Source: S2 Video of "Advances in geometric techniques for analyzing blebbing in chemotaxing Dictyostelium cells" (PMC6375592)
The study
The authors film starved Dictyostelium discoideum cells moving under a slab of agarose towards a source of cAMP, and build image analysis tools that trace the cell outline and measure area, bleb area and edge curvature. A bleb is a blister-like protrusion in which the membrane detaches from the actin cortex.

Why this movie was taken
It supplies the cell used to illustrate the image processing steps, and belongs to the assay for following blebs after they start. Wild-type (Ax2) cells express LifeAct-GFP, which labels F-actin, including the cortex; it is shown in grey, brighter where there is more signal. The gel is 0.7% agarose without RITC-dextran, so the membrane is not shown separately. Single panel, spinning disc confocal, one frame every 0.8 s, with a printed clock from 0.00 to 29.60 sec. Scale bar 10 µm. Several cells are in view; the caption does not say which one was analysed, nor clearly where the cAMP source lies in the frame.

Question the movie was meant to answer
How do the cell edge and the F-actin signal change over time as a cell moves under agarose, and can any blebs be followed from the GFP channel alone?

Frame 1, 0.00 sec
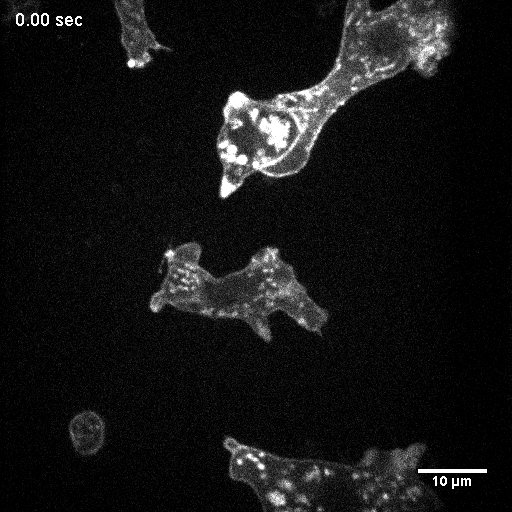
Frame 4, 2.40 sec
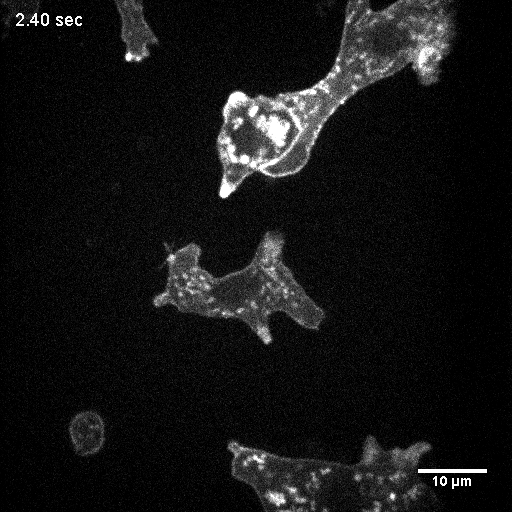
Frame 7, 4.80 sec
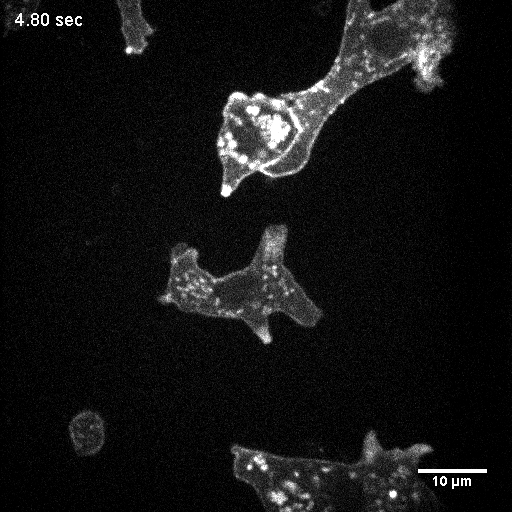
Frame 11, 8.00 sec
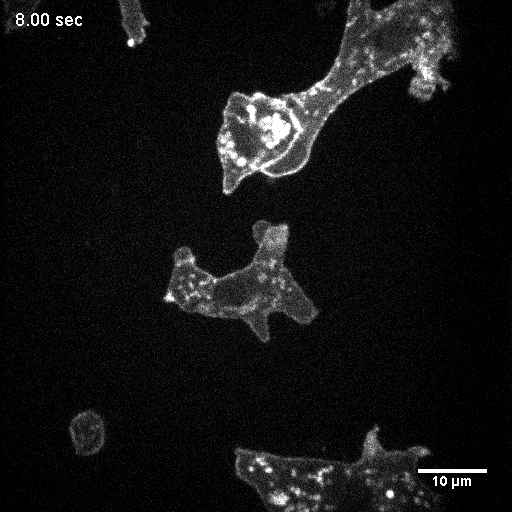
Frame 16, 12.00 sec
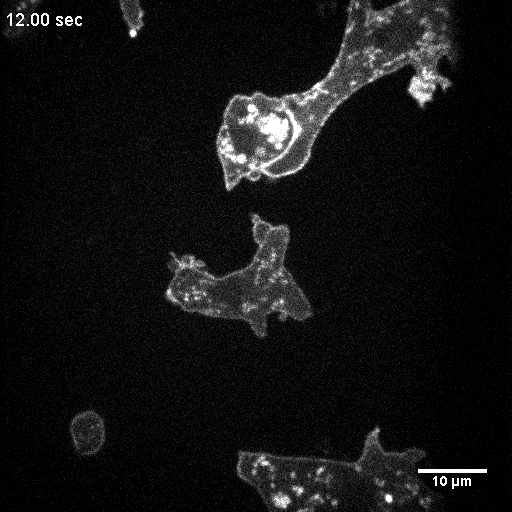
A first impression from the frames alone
In three cells, blebs open beside an F-actin-rich protrusion that has stalled or lost its F-actin. Seen in frames: the central pseudopod nearly stops before its flank blebs (frames 9-10). The bright cell's tip loses its dense F-actin over about the first 8-9 s, before buds (about frame 15) and a dome (frames 24-25) form next to it. The lower cell's F-actin-filled projection thins and dims before a dome opens at its base (frame 27). Known: Dictyostelium cells can combine pseudopods and blebs, and concave edges favour blebs. Inference: a failing pseudopod may set up the next bleb, by leaving a concave shoulder, a weakly anchored cortex, or pressure no longer taken up by polymerisation. The order is not identical: most of the central pseudopod's F-actin loss comes after its bleb, so stalling may matter more than actin loss.

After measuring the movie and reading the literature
Blisters open beside stalled, actin-filled cell arms
In three crawling slime-mould cells of one film, blister-like bulges opened beside actin-filled arms that had stopped growing or lost actin, but a fourth arm stalled without one, and no test here shows that stalling or actin loss causes the bulges.

First, what could not be shown. The idea that a failing pseudopod sets up the next bleb needs a higher bleb rate beside stalled than growing arms. I ran that test on eleven hand-scored protrusions: 14 of 14 neighbouring blebs fell in non-growing frames, but those are 372 of 418 frames (p = 0.20; 0.12 for the four arms seen growing). Pseudopods cannot be stopped at will in these films, so cause is untested.

What is seen. All three named cells behave as described. The central arm extends at about 0.95 um/s, slows about sevenfold, and a bleb opens on its flank at frame 9. The bright cell's tip loses half its signal, an underestimate because it starts saturated; a bud then opens about 5 um away and a dome fills the notch between. The lower projection stops at frame 12, dims far more than its cell, and a dome opens at frame 27. Bleaching is too small to explain this.

What goes against it. The upper-right protrusion stalls and dims without a bleb. F-actin loss is not a shared precursor: tip signal was rising at the central bleb, and S4's arm had brightened from about 35 to 89 before its flank bleb. In S1 and in S5 Fig the neighbouring end is still bright. Stalling precedes the bleb in three of four arms seen growing, with lags from 2 to 12 s.

A simpler account, also imperfect. Blebs favour concave edge, and published work says they form on either side of pseudopods from their concave flanks. My 18 blebs lean that way (median percentile 26, p = 0.02), but no movie is significant alone, and leaving out S3 removes the significance. Ten of 18 sit on concave edge; the central and S4 flank blebs do not. Distance to convex tips shows no excess over curvature-matched edge (p = 0.46), although that test includes every convex tip, not just stalled arms.

What the source reports. Figs 5-9 illustrate outline, area and curvature tools; bleb sites are tabulated by curvature. I found no account of arm arrest before blebs in what I read.

Verdict. Observation confirmed in three cells; interpretation undecided. I favour coincidence of known rules (about 60%). What remains is a narrow lead from three arms: growth arrest, rather than actin loss, may release flank blebs. It needs many arms followed through growth and arrest, scored blind, with curvature-matched edges and a membrane marker.

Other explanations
(a) Growth arrest releases a nearby bleb: about 20%. For: stall precedes bleb in 3 of the 4 arms actually seen growing (central, lower, S4; lags about 2, 12, 6 s), and 0 blebs in 46 growing frames. Against: the 4th (upper right) stalls with no bleb; lags are scattered; p = 0.12 for those four arms, 0.20 for all eleven.
(b) Loss of F-actin is the trigger: about 5%. For: bright tip and lower projection (2 of 3 named cells). Against: F-actin was rising or maximal at the central and S4 flank blebs, and the dimming upper-right arm made none.
(c) A whole-field change (compression, cAMP, or illumination from clip onset) stops pseudopods and starts blebs: about 13%. For: F-actin-rich tips in S2 and S3 fade early. Against: onsets spread over 20 s while another arm grows. No unilluminated control exists.
(d) Bleaching, focus or drift: under 2%. Local dimming far exceeds cell medians; focus may contribute to S4's brightening arm.

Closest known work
PMC5532237 (opened at keywords): says blebs tend to form on either side of pseudopods from highly concave flank regions, cites Tyson et al. 2014 for pseudopods inducing lateral blebs, and says geometry comes from earlier extensions and retractions that could help set bleb sites. Same: blebs beside pseudopods. Differs: in the passages read, no timing of arm arrest or tip F-actin before the bleb.
Tyson et al. 2014 PNAS: not found by search, not opened.
PMC7007555 (opened at keywords): load switches cells from pseudopods to blebs within 10 s; whole-cell, not per arm.
PMC6375592 (source, opened): concave bias of blebs.
PMC5800805 (keyword search, no match).
PMC7028084 (abstract opening only): partial Arp2/3 loss triggers blebbing in T cells.
Left as new: only the order 'arm stops, then flank bleb', in three arms (two in S2, one in S4), unproven.

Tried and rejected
Tests the claim needs: (1) bleb rate beside stalled against growing arms: run, not significant, hand-scored and not blinded. (2) Curvature-matched edges: run only for distance to any convex tip, no excess near tips (p = 0.46); not run for stalled F-actin arms specifically, too few. (3) Arp2/3 block, membrane marker, many cells: cannot be run on these films.
Rejected: F-actin loss as a general precursor; bleaching as the cause of tip dimming.
Discarded measurements: tip crops that clipped the arms (redone in 19, 23); point-based curvature (9/19 concave), replaced by bleb footprint (10/18), which omits the S4 frame-35 and lower-cell frame-33 events and adds the bright-cell dome, whose outline touches the border.

